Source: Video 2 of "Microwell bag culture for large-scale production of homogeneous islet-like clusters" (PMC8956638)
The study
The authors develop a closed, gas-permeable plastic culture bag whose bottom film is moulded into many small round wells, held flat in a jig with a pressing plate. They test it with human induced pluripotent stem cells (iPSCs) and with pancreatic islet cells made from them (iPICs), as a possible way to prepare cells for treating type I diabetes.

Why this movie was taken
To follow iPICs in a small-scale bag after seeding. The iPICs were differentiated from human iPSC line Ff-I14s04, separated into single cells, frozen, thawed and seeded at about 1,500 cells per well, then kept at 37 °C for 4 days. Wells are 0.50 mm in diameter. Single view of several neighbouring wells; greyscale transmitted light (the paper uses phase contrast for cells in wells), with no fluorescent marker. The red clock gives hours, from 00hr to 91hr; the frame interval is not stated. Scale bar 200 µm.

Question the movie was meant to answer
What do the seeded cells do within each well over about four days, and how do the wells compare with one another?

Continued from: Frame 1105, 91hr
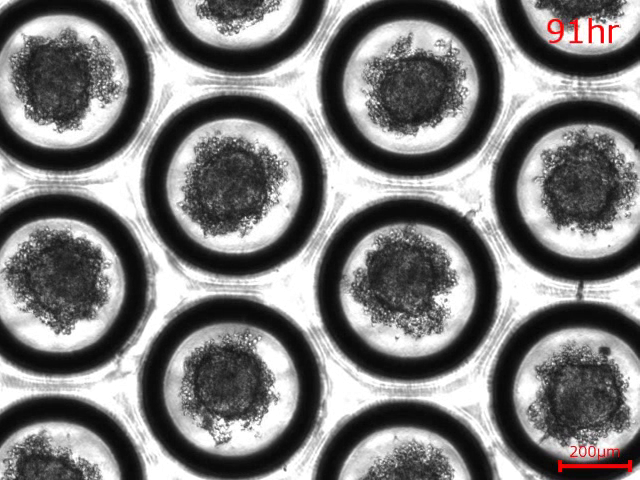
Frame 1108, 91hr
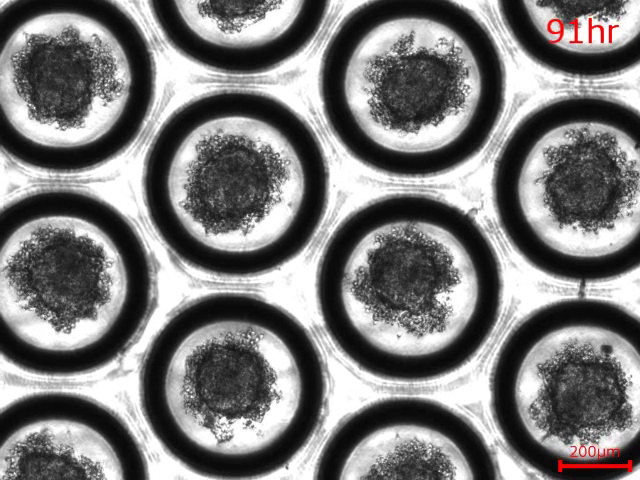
The islet aggregates did not visibly change over this interval. Each core keeps its shape and its place within its coat, and the split in the central well's coat neither closes nor widens beyond small flicker. The wells and their contents shift together by a few micrometres, which is stage or bag movement, not cell migration. The clock still reads 91hr and only one imaging step, about 15 minutes, has passed. This stillness fits earlier core shifts and coat rearrangements taking place over hours, and it cannot show that remodelling has ended.

Each well in view still holds one main aggregate with a loosely bound coat, while cell viability and islet function remain unresolved.

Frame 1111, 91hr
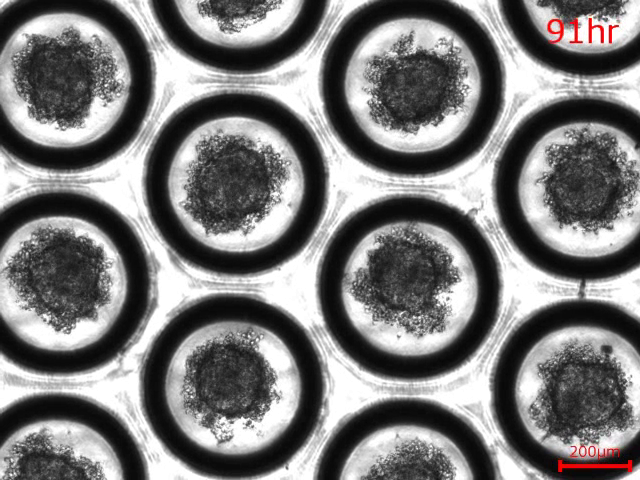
The islet aggregates again show no visible change: each core keeps its outline and position, individual coat cells stay in place along the rims, and the split in the central well's coat remains open to the same extent. The clock still reads 91hr, and this is one further image, about 15 minutes on. So short a stillness says nothing new about whether the cores have stopped remodelling, since their earlier shifts took hours.

The end state therefore stands as described. The thawed cells have rebuilt one cohesive aggregate per well, probably held by cell-cell adhesion and cortical tension, with a coat of rounded cells that never visibly joined the core. The wells match closely in aggregate size but less so in core shape and coat integrity. Whether those coat cells are alive, why the core interiors darkened over the last day and a half, and whether the cores make insulin would need viability and hormone assays.

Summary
Thawed iPSC-derived islet cells reached the wells in bulk within about the first 15 minutes, probably by sedimentation. By about 1 hr they were pulling away from the wall as a cohesive sheet, whose mean width fell from roughly 340 µm to 300 µm by 4 hr, at about 14 µm per hour. A strand tethering one sheet to the wall stretched and then parted at about 4.5 hr, suggesting that cell-cell bonds could carry load. The likely drivers are cadherin adhesion and actomyosin tension, neither imaged, with the shape of the floor perhaps helping to gather cells. After 4 hr contraction slowed steadily and had essentially ended by about 20 hr, while local rearrangement opened and then mostly resolved clefts. Between 16 and 32 hr each aggregate separated into a compact, dark-rimmed core and a coat of rounded, loosely held cells; the cores became rounder without shrinking. From 32 to 91 hr cores averaged about 200 µm and whole aggregates about 260 to 300 µm, while cores shifted and coats frayed or split. From about 54 hr core interiors darkened in every well.

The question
The movie answers the question clearly for form and only partly for biology. In every well in full view, the cells gathered into one main aggregate: scattered at first (00hr), a contracting sheet (04hr), a darker, lobed mass (16hr), then a core with a coat (65hr and 91hr). Wells followed the same course to closely similar sizes, with no main aggregate splitting in two. They differed in timing, core shape and coat integrity, as the notched central well at 91hr shows. Equal cell number cannot be confirmed, because height and overlapping cells are hidden. Viability, cell identity and insulin secretion are untested, and one view cannot speak for the whole bag.

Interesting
The core never visibly absorbs its coat over about 60 hours. Coat cells may be weakly adherent, dying or a different cell type. I am confident of the pattern, not the cause. Live/dead dyes, with E-cadherin, insulin and glucagon staining of sections, would separate these.

Cores keep shifting and changing shape at constant size, and coat splits open, narrow and reopen (67 to 91 hr). This could mean active contraction and neighbour exchange; rotation of an uneven aggregate is a real alternative. Confidence is moderate. Sparse nuclear labelling in 3D, with and without blebbistatin, would test it.

Core interiors grow paler from about 16 to 48 hr and then steadily darker to 91 hr, in all wells, while the clear margin around them keeps its brightness. Confidence in the change is high, in its cause low: thicker or denser tissue, altered cell contents and dying cells at the centre are all possible. Sections with viability and hypoxia markers at 48 and 91 hr would separate them.

A dark clump and a short dark strand in one well hold fixed places while tissue moves past them, the clump from the first image on. They are most likely stuck debris or film marks, not excluded cells or a tissue tether; imaging the empty well would confirm this.

